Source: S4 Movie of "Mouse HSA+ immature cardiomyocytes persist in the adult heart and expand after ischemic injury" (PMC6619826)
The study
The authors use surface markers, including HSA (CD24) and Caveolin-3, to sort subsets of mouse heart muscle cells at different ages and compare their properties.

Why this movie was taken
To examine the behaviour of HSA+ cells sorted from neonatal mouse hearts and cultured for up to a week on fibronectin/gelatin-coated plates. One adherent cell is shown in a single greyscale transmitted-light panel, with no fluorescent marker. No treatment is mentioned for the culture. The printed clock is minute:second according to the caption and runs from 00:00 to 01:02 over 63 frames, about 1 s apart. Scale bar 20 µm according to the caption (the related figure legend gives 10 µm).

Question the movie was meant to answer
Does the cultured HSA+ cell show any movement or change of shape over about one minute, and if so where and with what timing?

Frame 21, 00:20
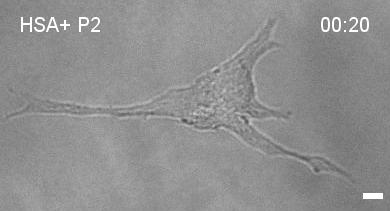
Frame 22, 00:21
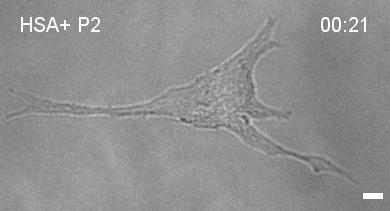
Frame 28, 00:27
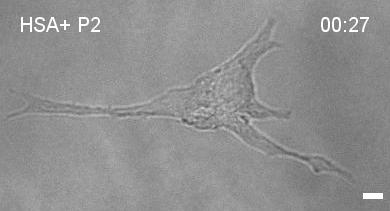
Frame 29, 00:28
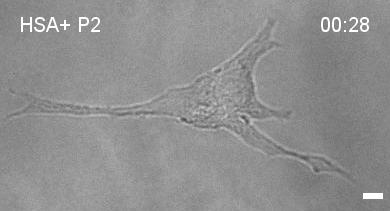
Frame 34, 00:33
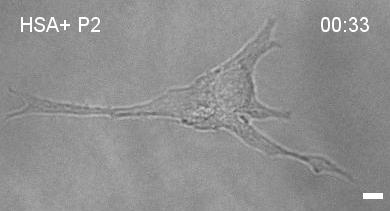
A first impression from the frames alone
The beat timing does not fit a perfectly steady rhythm aliased by sampling. Frames: from 00:20 to 00:56 the gaps between shortened samples are 7, 2, 4, 2 and 21 s, which is four different values without crossing the break. Established: a strictly periodic event of constant duration, sampled at a constant interval, gives at most three different return times (the three-gap, or Slater, result). Inference: if the sampling is even and the ten calls are right, beat rate, beat duration or both must vary. Irregular firing or a drifting rate is then needed; simple aliasing of a fixed rate is not enough. This narrows the choice left open in the notes.

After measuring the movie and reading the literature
Lone young heart cell beats unevenly
One cultured newborn-mouse heart muscle cell is caught shortened in 10 of 63 pictures, at spacings that a perfectly steady beat pictured at perfectly even times could not give; the well-known unevenness of lone heart cells is the likely cause, uneven picture timing is not ruled out, and the movie seems to start from the wrong frame.

What cannot be settled comes first: no acquisition timestamps exist here, so whether the unevenness lies in the cell or in the camera is untested, and the tests meant to rank steady, drifting and random firing failed to do so.

What is seen is clear. In this one cell 10 of 63 frames are shortened (body scores 0.72-1.26, other frames at most 0.13); the left arm agrees, background is silent, and the thin lower-right arm is too weak to tell. The reader's gaps of 7, 2, 4, 2 and 21 frames are correct.

The frame order probably is not. The jump at 20/21 has z = 24, whereas the last frame runs into the first like any neighbours (z = 0.09). The recording most simply ran 21-63, then 1-20. Restored, it has nine gaps with seven values, and the file-order gap from 19 to 21 is meaningless.

The three-gap argument is valid: 0 of 1,500 exactly regular simulations gave four values. But it excludes only a perfect clock. A 5% spread of beat intervals gives four values in 39% of runs, 3% frame jitter in 14%. Shifting samples by 2-3% of a beat restores a steady rate, and shuffled series need much the same. The 21-frame silence occurs in 9-13% of random placements, though the full combination, four values with such a silence, is uncommon under every model tried (at most 6.6%).

Two of two sibling cells are also uneven. S2, resolved in time, has 12 clean intervals with CV 0.18, and coarse sampling of it gave four or more gap values in 10 of 10 trials. S3 has 11 events with six or seven gap values in ten, but no gap above 9 frames. S2's printed clock would make contractions last over ten seconds, so clocks are not trusted.

The paper reports contractility only; '1:30 to 1:40' is a limiting-dilution frequency. Fig 4F labels this cell P2, so the S3 and S4 files or captions seem swapped. The nearest paper opened reports 50% frequency fluctuation in isolated rat myocytes; isolated mouse cells and murine cultures vary too.

Observation confirmed in one cell; interpretation holds only if sampling was even; biology already known. I put about 75% on real variability contributing. What remains new is one more example and a probable file-order fault. Timestamped imaging at 20 or more frames per second would decide.

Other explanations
1. Steady beat, uneven sampling: about 20% as sole cause, untestable without timestamps. Jitter of 3% of the frame interval gives at least four values in 14% of runs, 10% jitter in 54%; for seven, 10% jitter gives 15%. Displacing samples by 1.6% (43 frames) or 3.0% (63 frames) of a beat reconciles a steady rate; shuffled series need about the same (medians 2.4 and 2.9%), so the series has little power. Against it: these fits rely on grazing the contraction boundary, yet body scores are all-or-none. Printed clocks do not help: S2's steps 3 s per frame, making 4-6-frame contractions 12-18 s long, so clocks look assigned (inference).
2. Smooth rate drift: 2 misfits, shuffles 1-3; neither supported nor excluded.
3. Slow firing with a true long pause (about 20%, a sub-case of irregular firing): a gap of at least 21 arises in 8.5% (6 in 43) or 13% (10 in 63) of random placements, so no special pause is needed.
4. Mis-scored frames: excluded for body and left arm.
5. Splice inside 21-57: no discontinuity; largest relaxed links there are 53-54 and 54-55 (2.38, 2.37), far below 3.29.

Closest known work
Nearest: PMC1164432 (opened, passages): isolated single rat cardiac myocytes have 50% fluctuation of beating frequency, steadied by coupling. Same: uneven beat of a lone cell. Differs: rat, 1/30 s sampling, agarose chamber, not HSA-sorted. Left as new: one HSA+ cell as a further example, and the file-order fault.
PMC8178324 (opened, passages): 73 isolated mouse primary cardiomyocytes, mean intervals 0.12-5.3 s, CV per cell. Differs: unsorted, resolved timing.
PMC9541716 (opened, passages): murine cultures with irregular intervals, short runs and a 6.07 s pause. Differs: cultures on electrode arrays.
PMC6619826 (source, opened): contractility only.
PMC7720908 (title and abstract only): aliasing in microscopy.

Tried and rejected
Threshold dependence of the ten calls (rejected for body and left arm). Duplicate frames in S4 (none). First displacement fit had a degenerate zero-rate solution and was redone. Steady-rate and chirp fits: no better than shuffles. S2 peaks 221 and 225 treated as glitches and frozen frames near 288-300, 332-336 and 368-369 avoided by using clean segments only. Printed clocks as timing evidence. File-order gap from 19 to 21: probably not real. S3 event list by three thresholds: 18-21 displaced frames, 11 merged events each time.

